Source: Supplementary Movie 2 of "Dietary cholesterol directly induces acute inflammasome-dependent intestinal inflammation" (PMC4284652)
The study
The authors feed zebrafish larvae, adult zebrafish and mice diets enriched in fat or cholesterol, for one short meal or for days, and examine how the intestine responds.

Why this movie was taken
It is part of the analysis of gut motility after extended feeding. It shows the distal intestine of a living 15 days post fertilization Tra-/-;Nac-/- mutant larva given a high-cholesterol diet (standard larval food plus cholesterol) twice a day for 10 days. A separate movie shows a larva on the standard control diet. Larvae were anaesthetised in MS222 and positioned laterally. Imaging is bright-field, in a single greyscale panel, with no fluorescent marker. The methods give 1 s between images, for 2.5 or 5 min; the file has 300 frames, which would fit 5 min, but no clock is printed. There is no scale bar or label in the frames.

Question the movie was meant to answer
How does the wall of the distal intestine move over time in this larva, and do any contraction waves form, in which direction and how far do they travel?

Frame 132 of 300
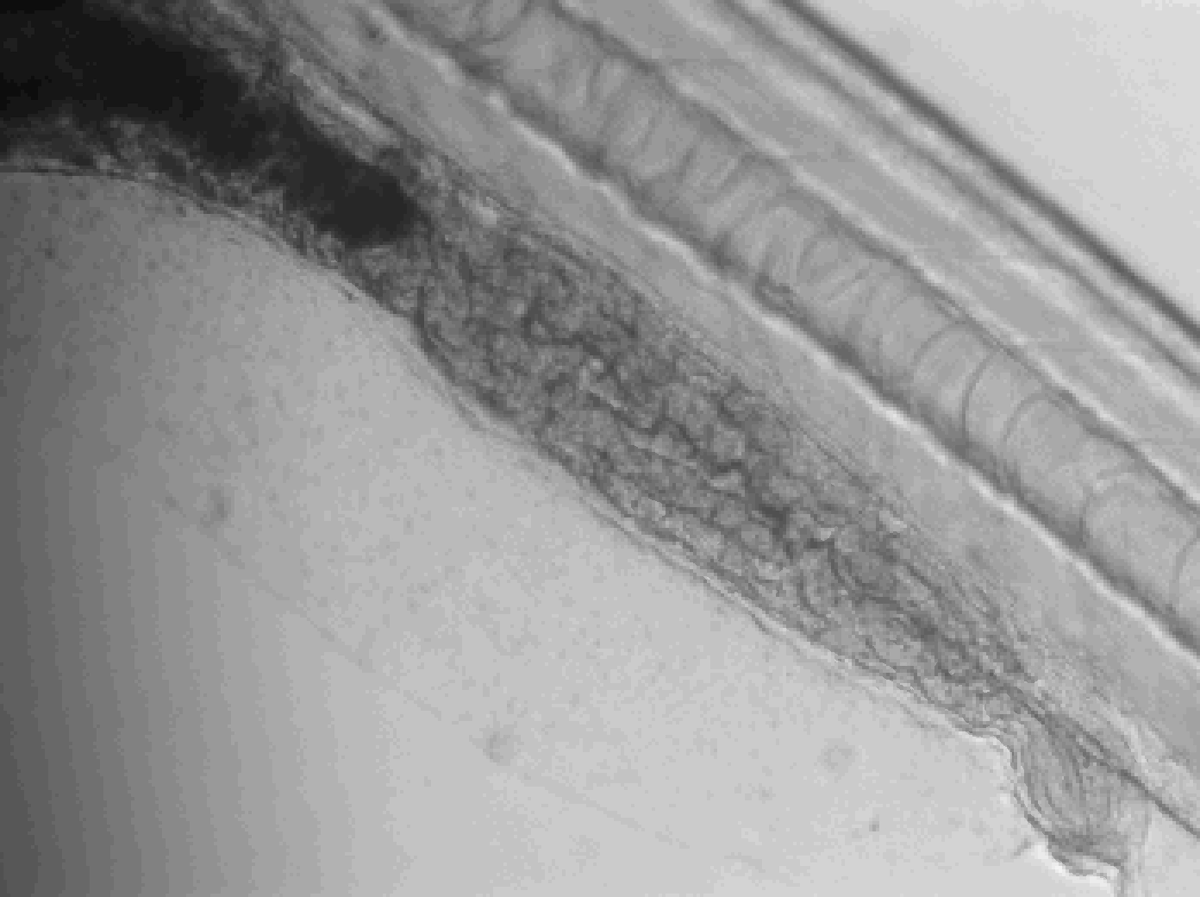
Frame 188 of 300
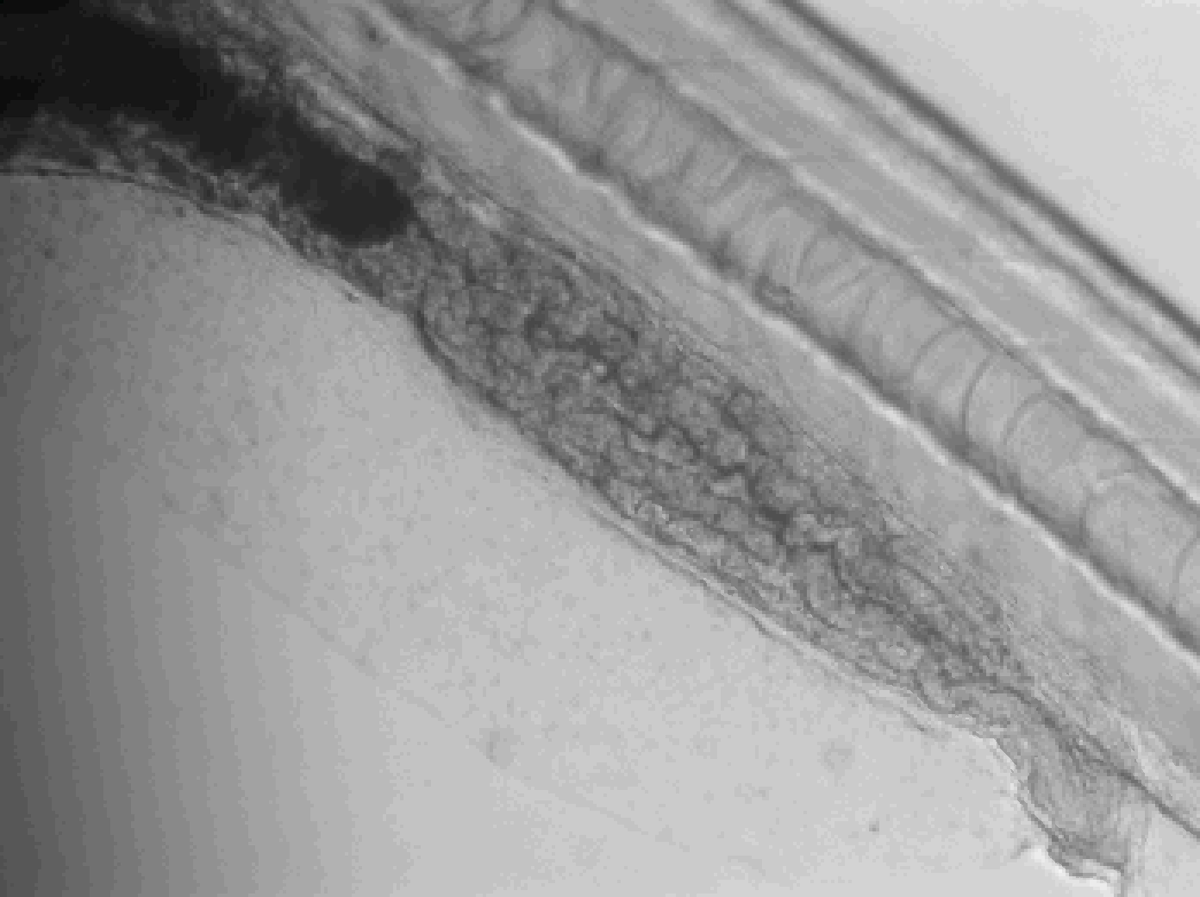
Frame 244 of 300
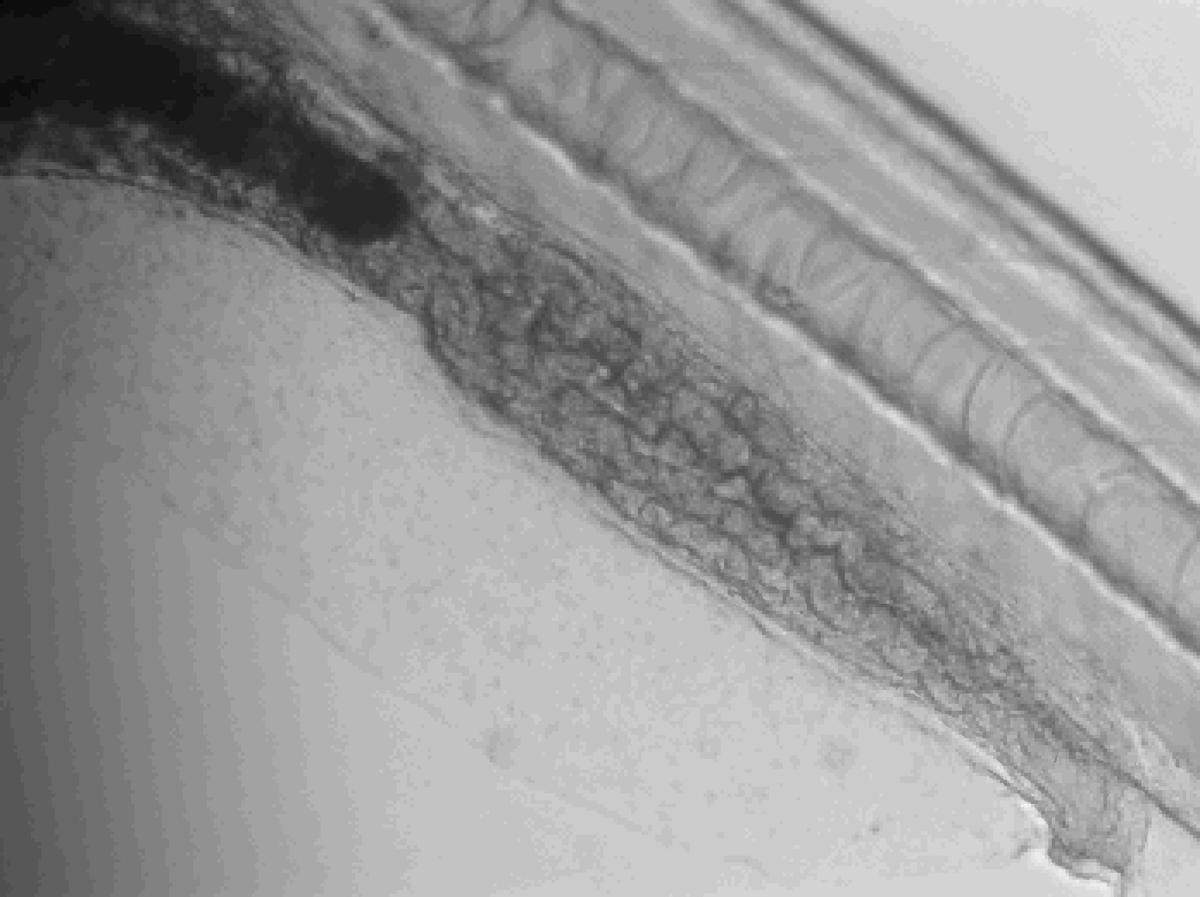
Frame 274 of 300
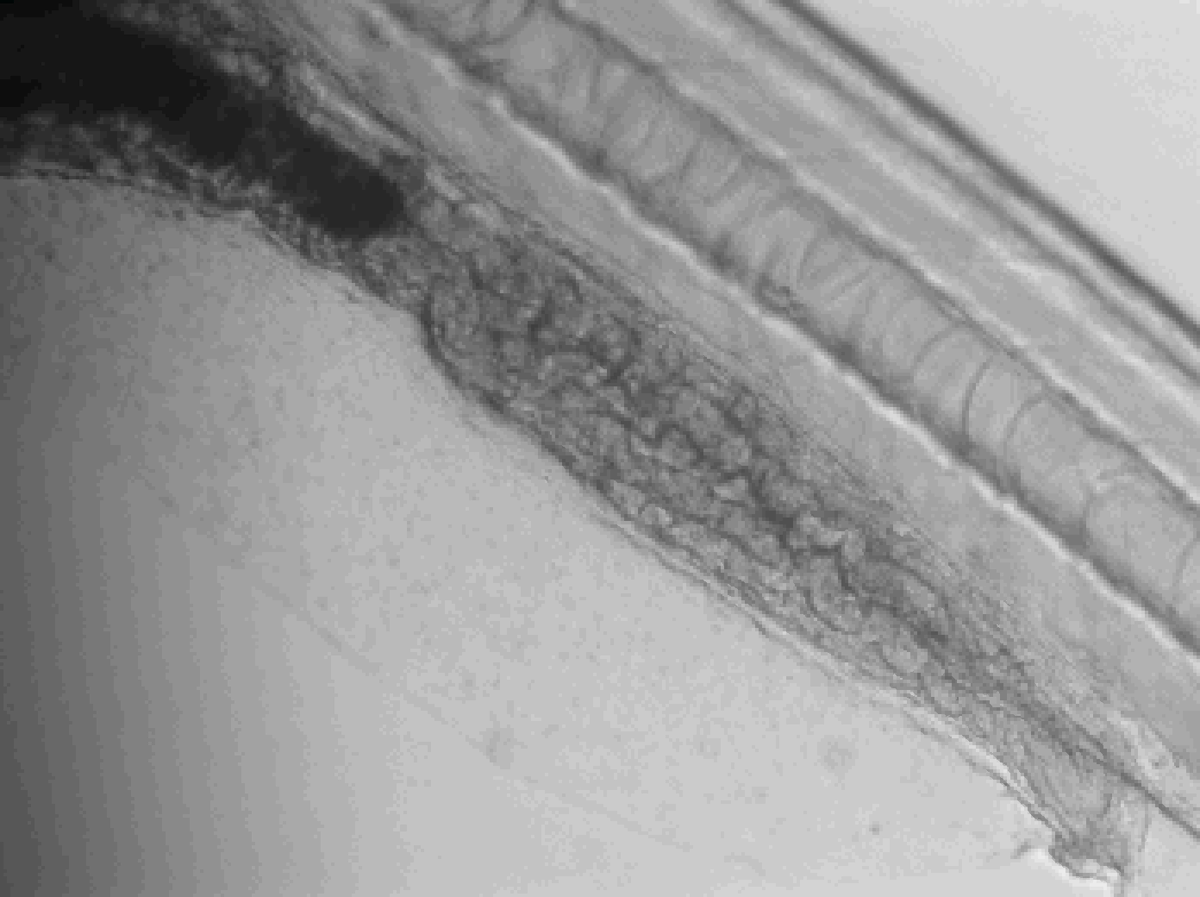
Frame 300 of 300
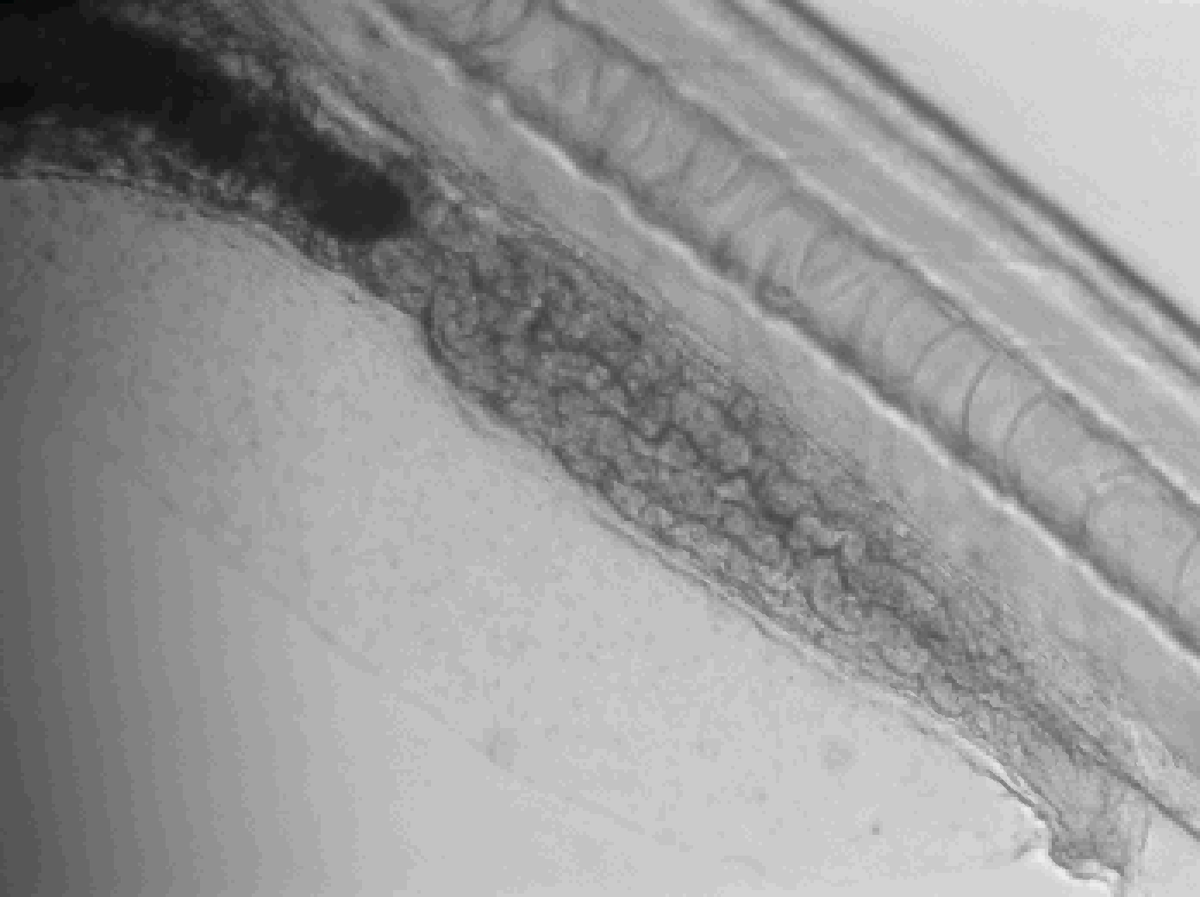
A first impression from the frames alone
A tailward contraction drives the residue headward, as if the junction were a rhythmic brake. In each regular cycle the narrowing starts beneath the mass and reaches the crease just behind it, yet the mass slips headward as the crease sharpens, while the folds on the far side are pressed tailward. Wave direction and content direction are therefore opposite. Classical peristalsis needs a ring on the head side of the bolus and relaxation ahead of it; here the deepest ring ends up on the vent side. Probably the wave slips past a mass it cannot occlude and closes only behind it, so the same rhythm holds contents back. This resembles in function, though not in wave direction, the retrograde brake-like rhythms known in the mammalian rectosigmoid. A low contraction force, or a mass too stiff to indent, could give the same result without a dedicated brake.

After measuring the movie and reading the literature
Weak gut squeeze moves contents backward
In one cholesterol-fed fish larva, each weak tailward squeeze at a gut junction shifts the residue, together with the gut wall below it, towards the head, whereas in one control larva the residue goes tailward as the wave crosses the same place and rocks back only later; nothing shows that this is a brake.

Tests first. The claim of opposite wave and content directions needs a matched control, wall-defined events and muscle or pressure imaging. The first two were run; the third cannot be. The matched control went against my earlier conclusion that the behaviour is shared.

Seen. In this one anaesthetised cholesterol-fed larva, the junction contracts about every 28-29 frames. In 7 of 7 events the rear of the dark mass moved headward 5-22 px while the folds behind moved tailward 5-9 px, with the body within 0-1 px along the axis. Choosing events from wall motion alone gave 6 of 6 for both, although a circular-shift control reached only p=0.078, a weak test for a periodic signal; before frame 115 it was 3 of 4. Narrowing is net tailward but nearly simultaneous across the junction. Mass motion and crease narrowing rise within 0-2 frames, so neither refutation holds and causal order is unresolved.

The word 'slips' fails: epithelium below moved headward with the mass in 7 of 7 events, while the dorsal wall stayed nearly still. A gut segment, not contents alone, is displaced.

In the one control larva, with the ring at the matched position, the mass moved tailward in 6 of 8 cycles; it moved headward in 8 of 8 only when the ring was about 300 px beyond. So rocking without net gain occurs in both larvae, but its phase differs. The control wall also moves far more beside the mass and beyond the junction.

Untested. I infer that a weak wave which closes mainly at the rear of the mass, and fades there, squeezes both ways (about 55%). Longitudinal shortening upstream remains a serious rival (about 25%), favoured by the unequal ventral and dorsal walls. Mass size or individual variation could explain the contrast (about 15%). A dedicated brake is unlikely (about 5%): no transit was measured, the control also gains nothing, and the human brake is predominantly retrograde. Diet effects cannot be judged from one fish each.

Source paper. It reports incomplete peristalsis and shorter waves on this diet and plots wave length. Fig. 7c shows the stopping contraction without visible residue; Supp. Fig. 5 reports transit for other treatments. Residue direction is not described. The nearest paper opened is on shank3 larvae, whose beads slosh to and fro elsewhere in the gut. What is left as new is the phase of residue motion against a short wave, in one larva. A closely titled 2020 study of larval fish peristalsis was not available to read.

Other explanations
1. Longitudinal shortening upstream pulls mass and ventral wall headward, with the crease partly a buckle (about 25%; may act with the ring). For: far-headward gut in phase, r 0.97; ventral wall moves 7-19 px, dorsal 0-2 px. Against: folds go tailward at the same moment, 6 of 6. Needs muscle imaging; cannot be run.
2. Same rhythm in any larva, differing only in mass size or stiffness or in this one fish (about 15%). For: control mass also rocks, 8 of 8, without net tailward gain. Against: opposite sign at matched ring position. Needs more larvae per diet and matched boluses. Mass thickness changes are confounded by its shift.
3. Dedicated brake (about 5%). For: mass crests fall from 38 to 31 px after frame 119, so no tailward gain. Against: the control mass gains nothing either; wave runs tailward, unlike the predominantly retrograde human pattern. No transit measured.
4. Body, stage or focus motion: excluded for axial shifts.

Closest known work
Nearest: PMC6357389 (opened). shank3 zebrafish larvae: ingested microspheres repeatedly 'slosh' anteriorly and posteriorly between bulb and upper intestine, with slow transit; none in wild type. Same: to-and-fro contents with dysmotility in larval zebrafish. Differs: other gut region, genetic model, 10 s imaging, not tied to wall position. Left as new: phase of residue motion against a short anterograde wave in the distal gut, in one larva.
PMC4284652 (source, opened): short wave, no content motion.
PMC11611181 (opened): posterior intestine anterograde in its proximal two thirds, mixed at the rectal end; no content against wall.
PMC3997013 (opened): rabbit colon, contraction oral to the moving bolus; the opposite geometry.
PMC10703907 (opened at search words): mouse segmental forward and backward contractions; this weakens novelty of two-way squeezing.
PMC13002558 (opened): human rectosigmoid brake, predominantly retrograde, 2-6 cycles/min; about 2/min here, opposite wave direction.
PMC11708011 (opened): velocimetry amplitude in larval gut.
Kikuchi 2020 on anterograde and retrograde peristalsis after feeding in larval zebrafish is the likeliest overlap: seen only in a reference list, not found by search, not read.

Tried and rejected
Rejected: my first claim that control and HCD larvae share one ring mechanics; it failed the matched-position test. Rejected: 'mass slips'. Threshold edge map noisy and tip track at n=0 failing in some frames, replaced by flow and template matching. Flow and template matching disagree on ventral wall motion (75-90% of the mass against about equal), probably edge aperture, unresolved. Control folds not template-matched (scores 0.34-0.63), so flow used. In the control, flow and template estimates of late headward motion differ (0.7-10.3 against 7-17 px), though both are 8 of 8. Indentation of the mass not separable from its axial shift. Wave lag is weakly correlated at its ends. Scripts failed in checks and were rerun in a check.

